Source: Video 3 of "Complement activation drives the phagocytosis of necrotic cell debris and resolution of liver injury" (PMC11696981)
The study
The authors injure mouse livers with a paracetamol overdose or a small local burn, and use intravital microscopy, flow cytometry and cell assays to examine how complement and white blood cells deal with necrotic debris.

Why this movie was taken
It belongs to the burn part of the work, where the injury is local and easier to film. A burn of about 1 mm³ was made with a cauterizer in the liver of an anaesthetised mouse, and a drop of pHrodo Red succinimidyl ester was put on it. This dye binds proteins and brightens in acid compartments. Imaging is spinning-disk confocal, 25X, about 6 h later. Red: pHrodo. Cyan: most likely neutrophils (Ly6G; shown green in the matching figure). Genotype is not stated, probably wild type. Single panel; labels and a dotted line mark the injury border (lower left) and necrotic core (upper right). One image every 30 s; printed clock 0:00 to 59:30 (min:s). Scale bar 50 µm.

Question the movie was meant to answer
How do neutrophils behave in and around the burn over about an hour, and how do they relate to the labelled debris?

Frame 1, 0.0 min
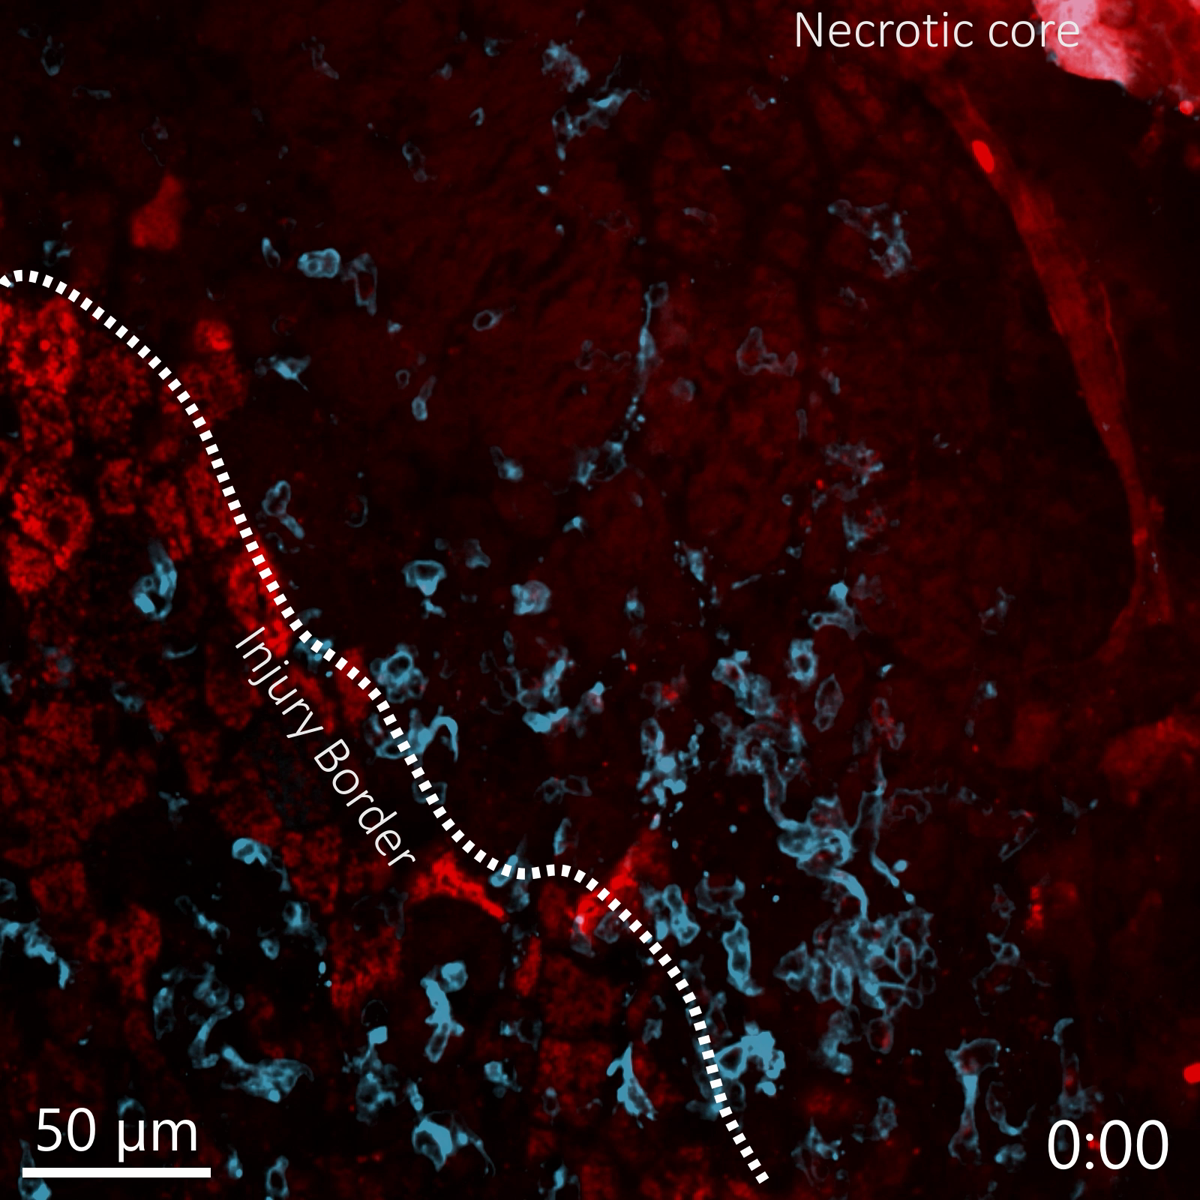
A burned mouse liver is shown about 6 h after injury, when neutrophils have already entered the dead tissue. Healthy liver consists of plates of hepatocytes separated by sinusoids, the narrow capillaries through which neutrophils usually arrive. In sterile liver injuries studied elsewhere, danger signals, chemokines and complement fragments from dead cells draw them across the border, where they can engulf debris. pHrodo binds proteins of the burned tissue and brightens if that material reaches an acid phagosome, so the movie can relate neutrophil movement to debris handling.

Hepatocytes outside the border hold granular signal around dark, nucleus-like areas, probably acid lysosomes, though autofluorescence could add to it. The necrotic side is dim and diffuse, with faint cell outlines, as expected of labelled protein lying in non-acid surroundings. The bright strand near the core is possibly a damaged vessel or its matrix.

Neutrophils, outlined as surface Ly6G staining would predict, occupy both sides. They gather most densely just inside the lower border, including a cluster about 40 µm wide, and thin out toward the core. Many are elongated or branched, suggesting crawling. A few overlap small pHrodo spots, but one frame cannot separate uptake from contact.

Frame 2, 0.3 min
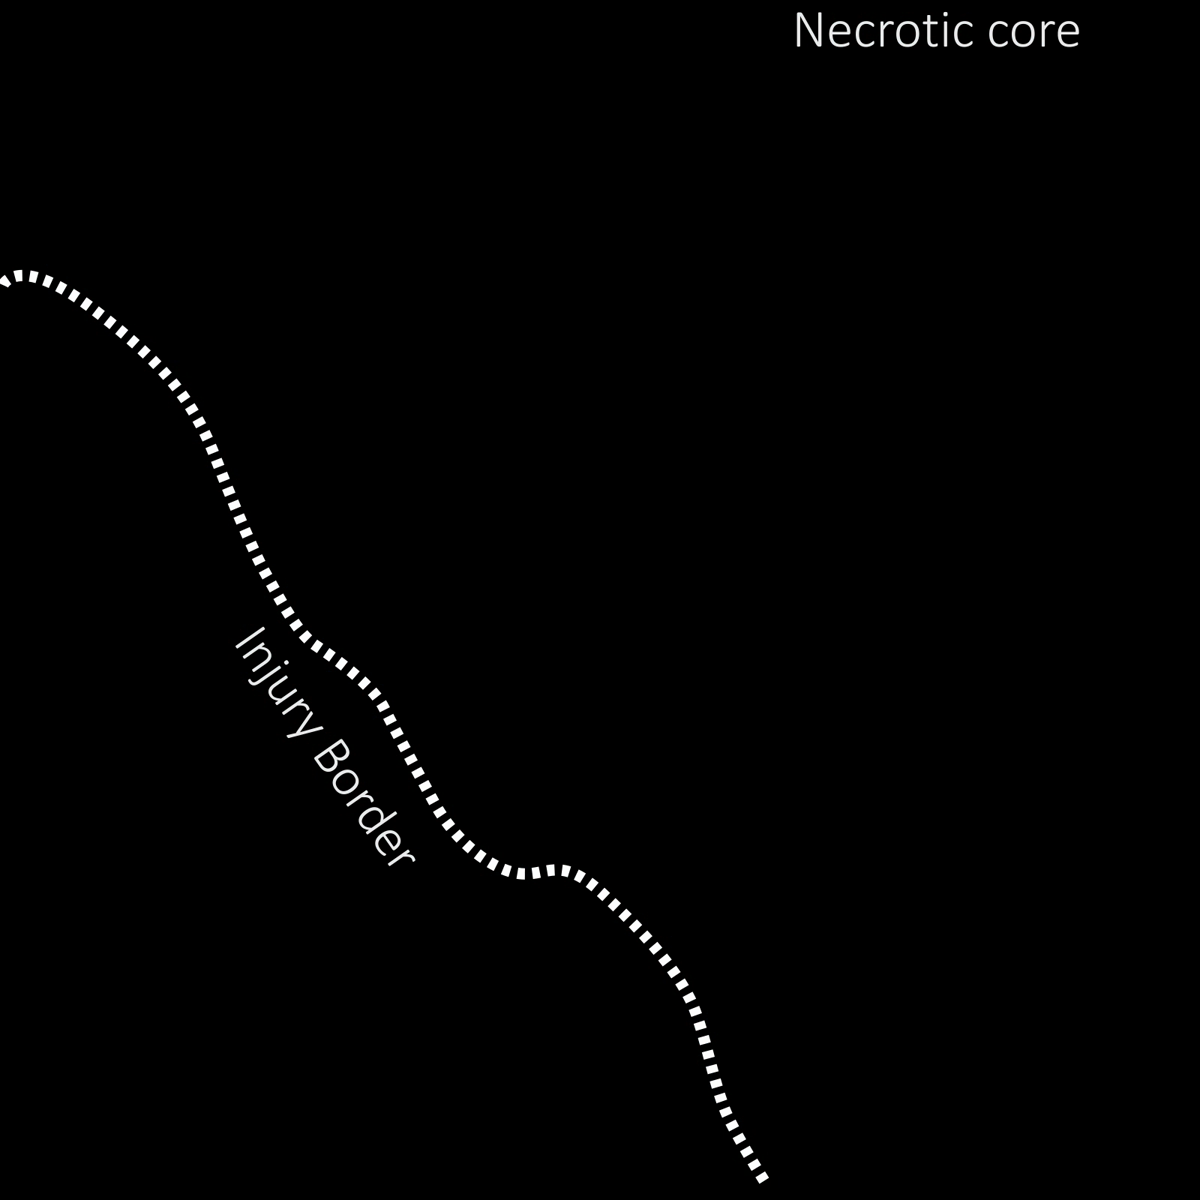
The liver cannot be read at this moment: neutrophils, hepatocyte granules and necrotic matrix all vanish together, along with the clock and scale bar, while the drawn border and labels remain, so this is a blank video frame rather than a tissue response. No biological process fits. Crawling neutrophils in tissue typically cover only several micrometres per minute, far too little to empty both sides of the border in about 20 s. pHrodo ester is covalently attached to protein, and even a rise in phagosome or lysosome pH would dim it without removing Ly6G signal.

The neutrophil positions and debris contacts described at 0:00 therefore remain the starting point, and migration or uptake must be judged from the next frame that shows tissue.

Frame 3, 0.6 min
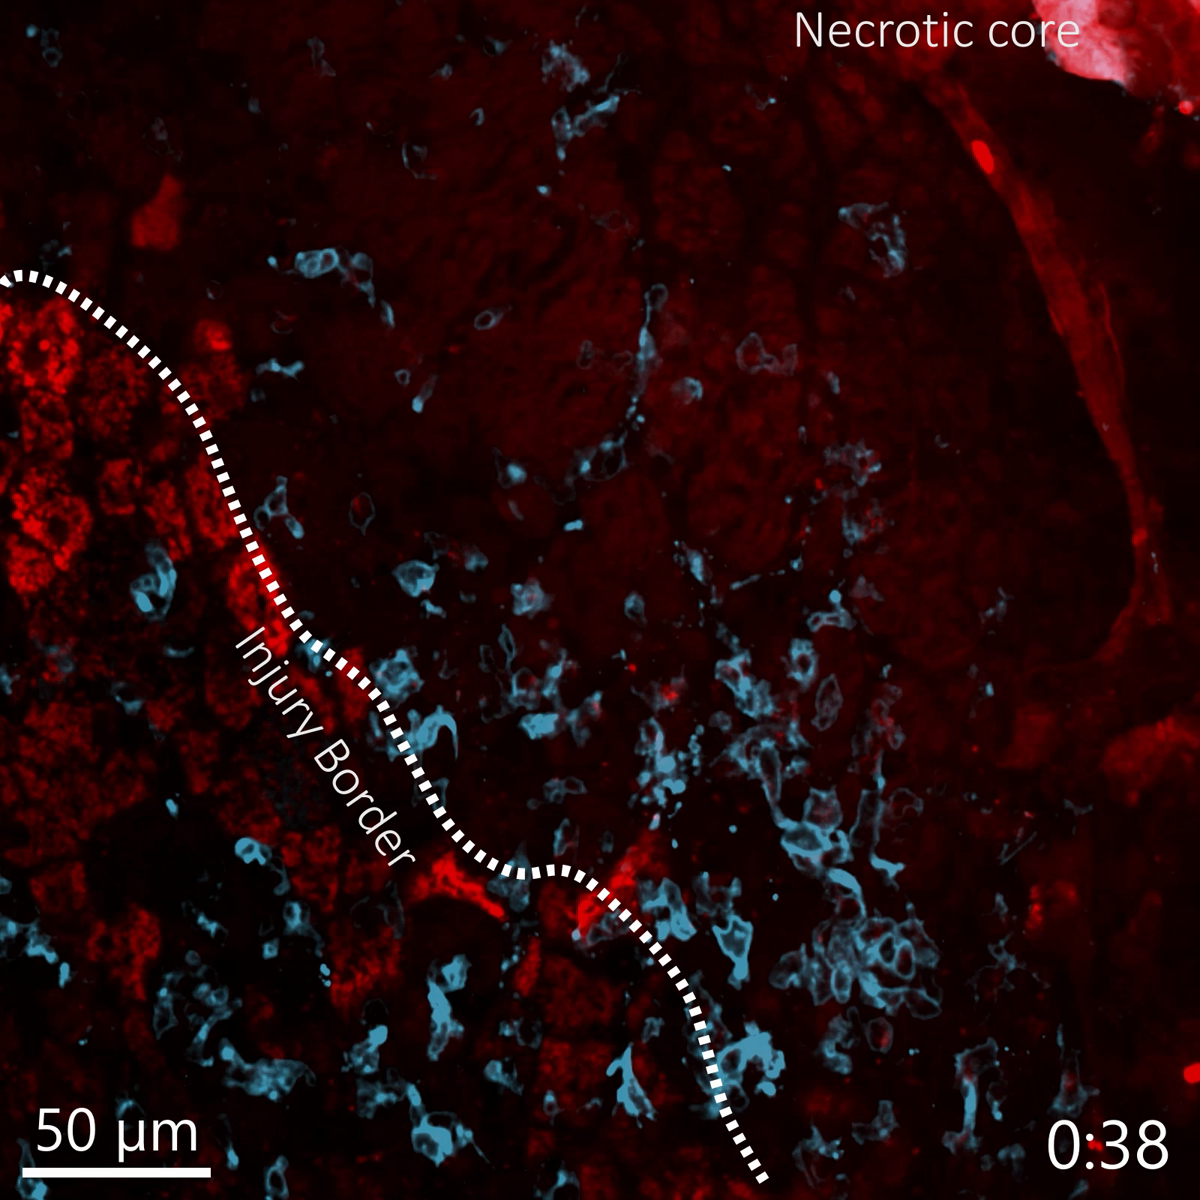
The liver is visible again with the same organization as at 0:00, which confirms that the blackout was not biological. Neutrophils still fill the outer part of the burn and thin out toward the core, and their roughly 40 µm cluster persists. One tissue view after the gap is too little to measure migration or directed recruitment.

Neutrophil shapes suggest cells working through an uneven matrix: one at the border is curved into a hook, and others are stretched. Small Ly6G-positive beads lie between some cells, including a group of rounded bodies inside the border. These could be shed membrane, retraction fibres or fragments of dying neutrophils.

Some Ly6G outlines enclose faint pHrodo spots, as expected if debris sits in acid phagosomes, though overlap in depth is not excluded. The strongest signal near them comes from two irregular bodies along the border without a clear Ly6G outline, possibly macrophages or injured hepatocytes, so pHrodo brightness alone does not identify neutrophil uptake.

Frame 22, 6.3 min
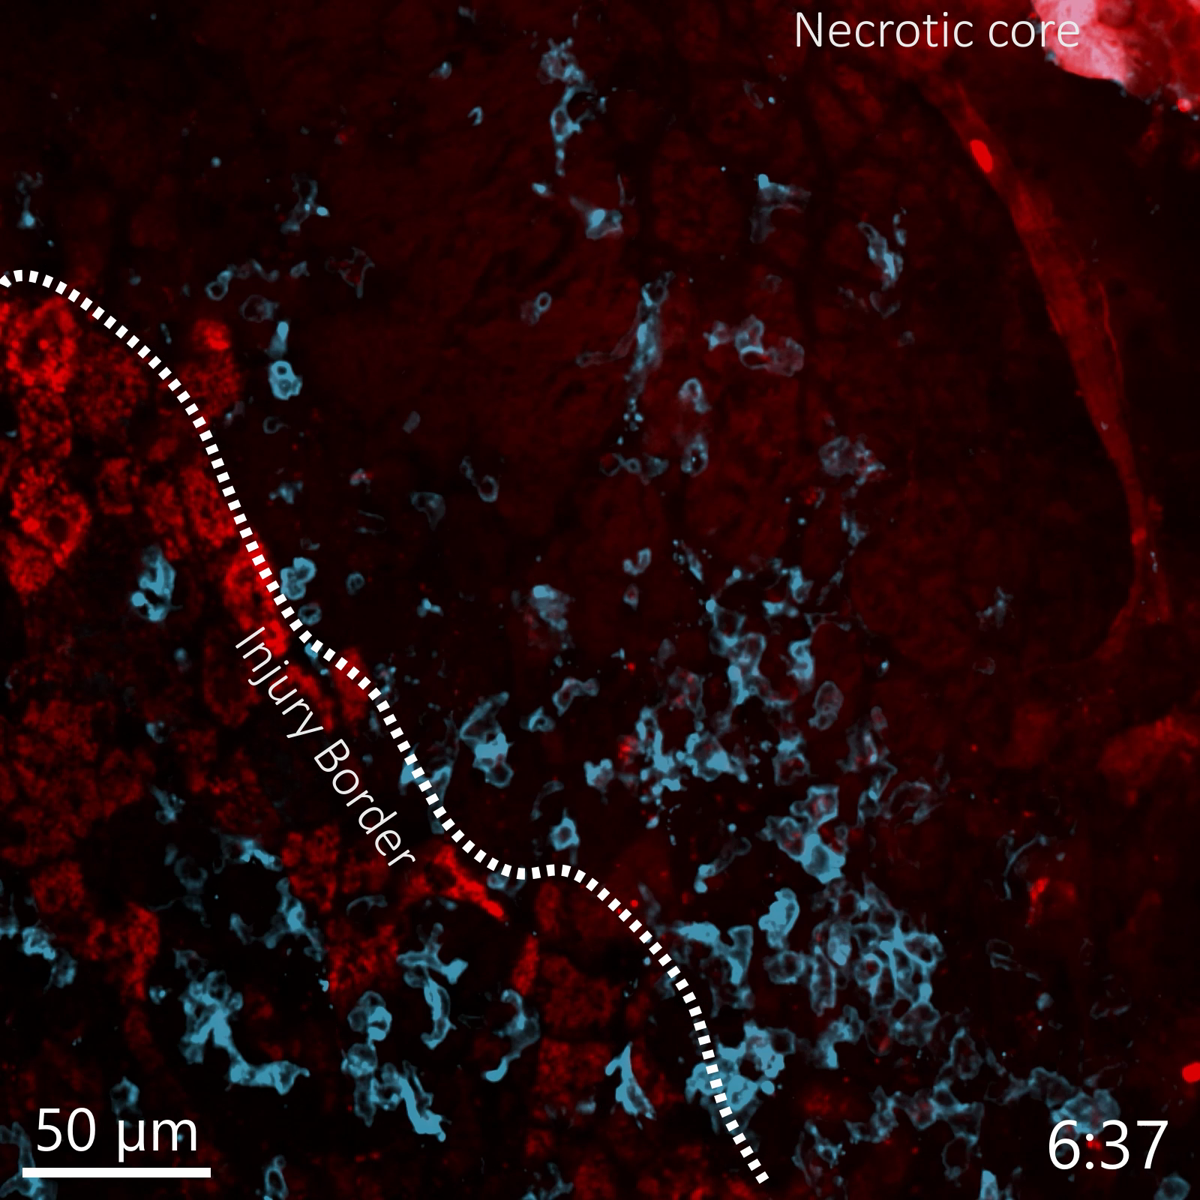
A cell at the injury border loses its acid-compartment signal over these six minutes. Its pHrodo changes from bright and granular to diffuse across a body about 25 µm long, then nearly disappears. That order suggests leaking or de-acidified lysosomes, perhaps as an injured hepatocyte or macrophage dies. The neighbouring bright cell stays bright, which argues against bleaching or a general focus shift, though local movement in depth remains possible. Neutrophils touch the fading cell early on, but contact does not show that they caused the loss. A second, isolated pHrodo-positive body farther inside the burn also fades.

Neutrophils keep crawling and changing shape, but not as one wave toward the core. Several hold their place, while others join the existing cluster, which is now broader and more tightly packed on its border side. In other sterile injuries, leukotriene B4 and chemokines relayed between neutrophils drive such swarming, so a similar relay is plausible here. Small pHrodo spots persist among neutrophils and beads, without clear new uptake.

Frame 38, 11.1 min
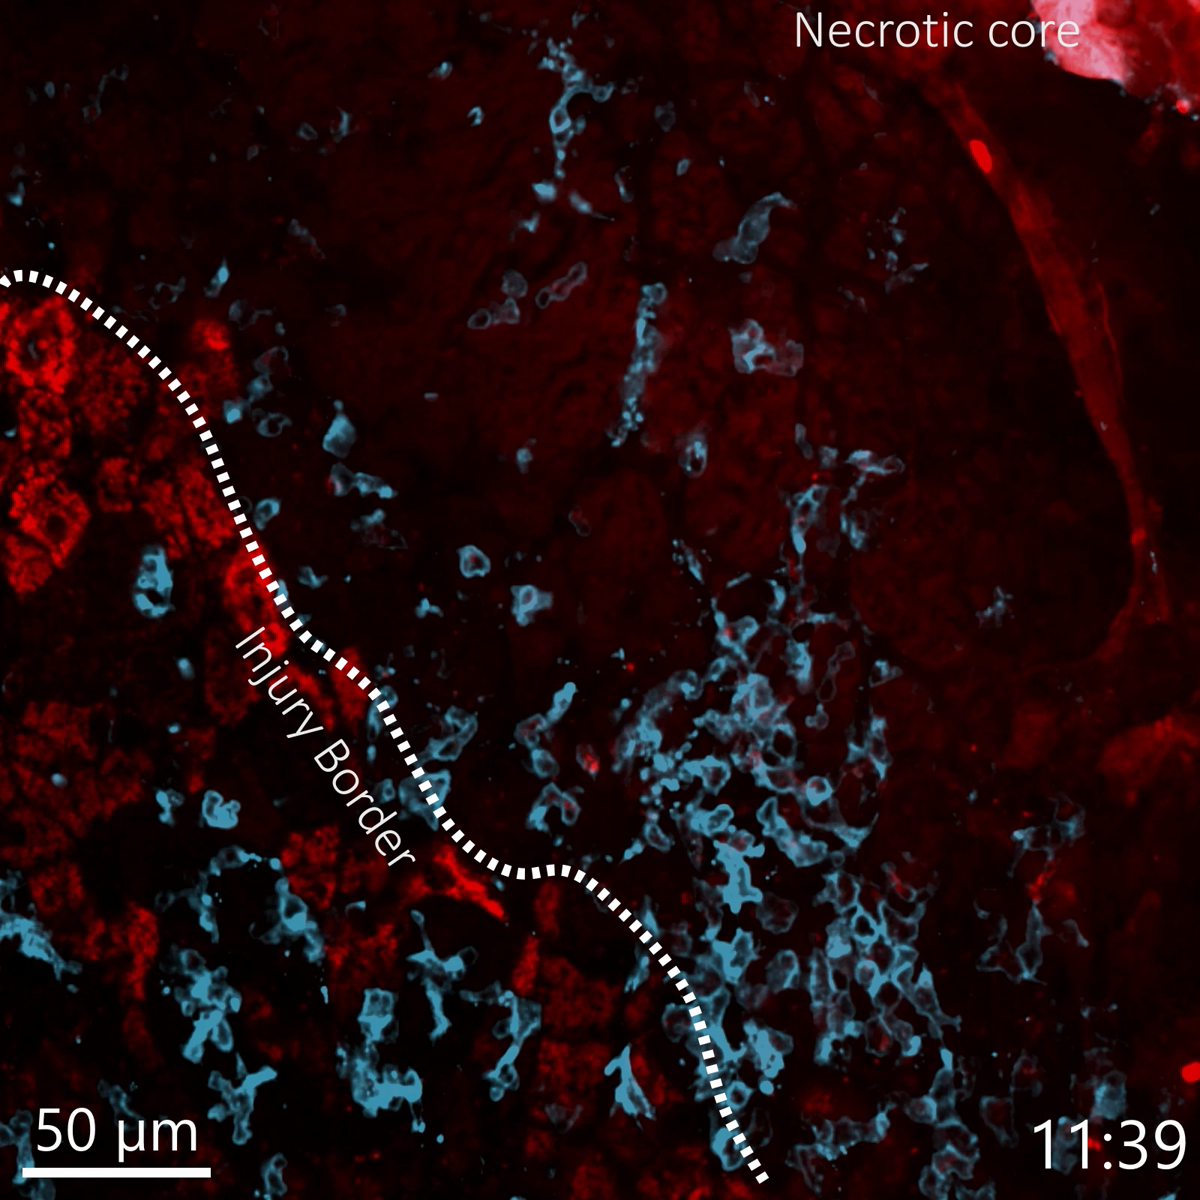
Neutrophils now gather most strongly at a second site, around the Ly6G-positive beads and rounded bodies inside the border. Over five minutes, scattered cells there thicken into a dense network, while the original cluster loosens into a more open mesh and stretches along the border. Recruitment therefore seems to shift between local foci rather than advance on the core. In other sterile injuries, neutrophils swarm around dying neutrophils, so those bodies may be cell remnants feeding such a relay, though no death is visible here.

Elsewhere, one neutrophil moves from near the border about 20 µm into the burn, roughly 4 µm/min, while a column of Ly6G-positive cells deeper in stays put, possibly lined up in a dead sinusoid.

A pHrodo patch beside the growing swarm shifts about 10 µm toward the border and ends with overlapping Ly6G signal. This suggests that a phagocyte, perhaps a neutrophil, carries it, but dragging of extracellular debris remains possible. On the living side, two dimmer hepatocyte areas lose roughly half or more of their granular signal while the brightest hepatocytes hold theirs. Acid-compartment loss is therefore spreading locally, probably through leaking or de-acidified lysosomes rather than bleaching, though a local change in depth could contribute.

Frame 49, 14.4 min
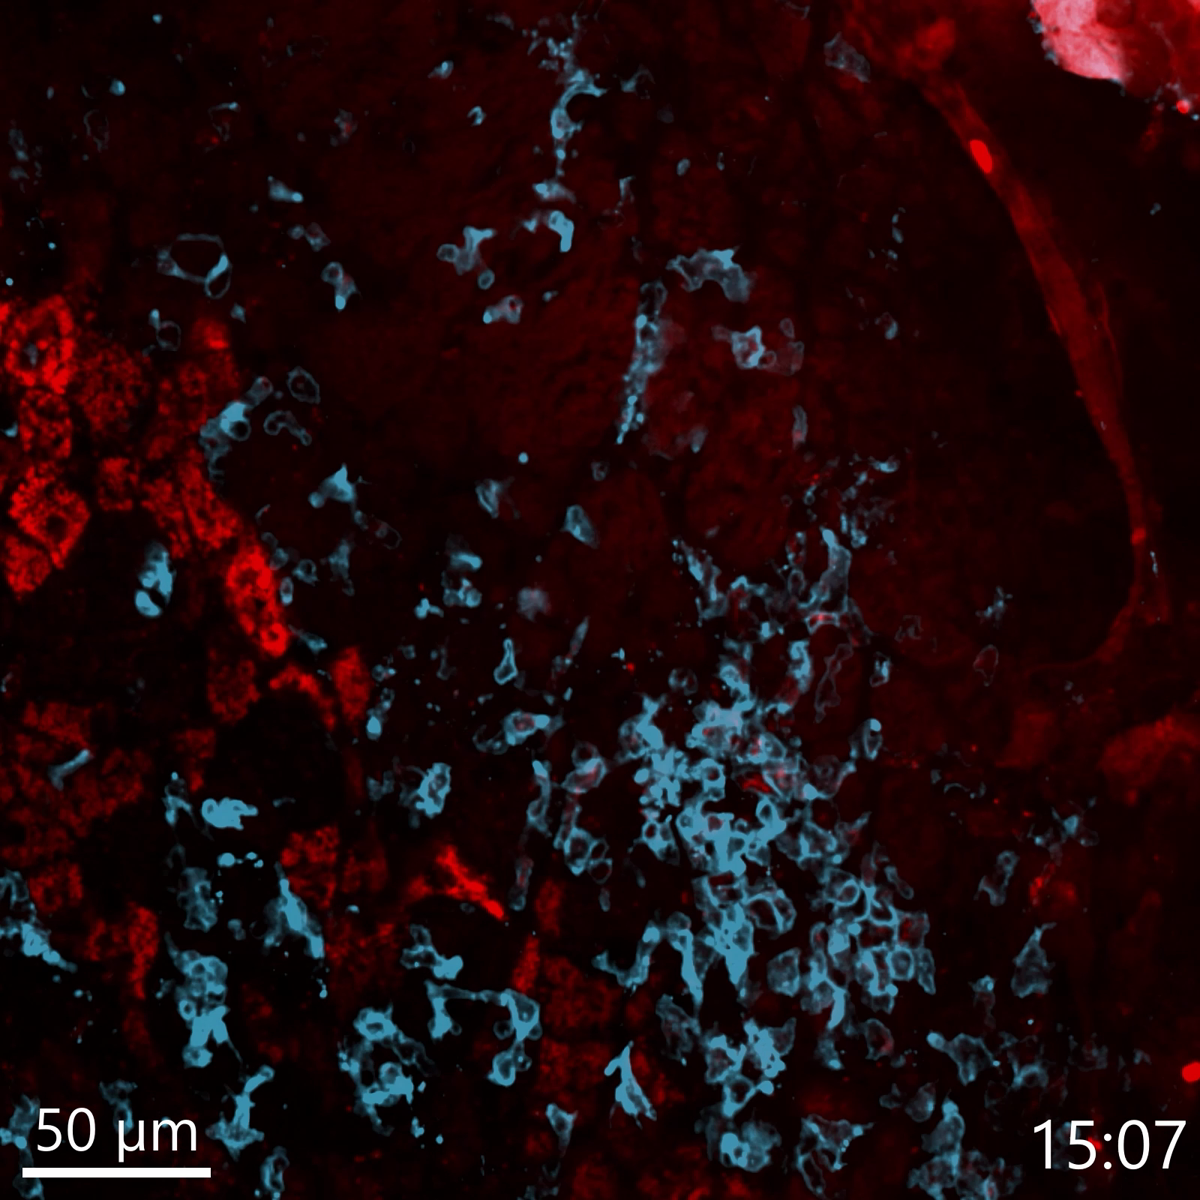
The neutrophils are consolidating their second swarm: over about three minutes the loose network around the Ly6G-positive bodies contracts into a dense, touching mass, almost continuous with the original cluster, while cells along the border thin out. Elsewhere, mutual attraction followed by slowing in the centre produces such packing. Response remains local: one deeper neutrophil travels roughly 15 µm toward the border, while the column beyond it and many cells in the living tissue hold position.

Debris handling looks more convincing. The pHrodo patch beside the swarm becomes surrounded by Ly6G, then dims and spreads within the outline, favouring a neutrophil carrying it over simple dragging. Fragmentation or poor acidification could explain the dimming; human neutrophil phagosomes have been found alkaline rather than acid (PMC6405516). Inside the swarm, another pHrodo body appears, brightens and stretches among neutrophils, suggesting acidifying debris in a phagocyte or material pulled into focus. The bright border cells keep their signal, but two dimmer hepatocyte areas on the living side are now almost dark, so lysosomal loss continues there.

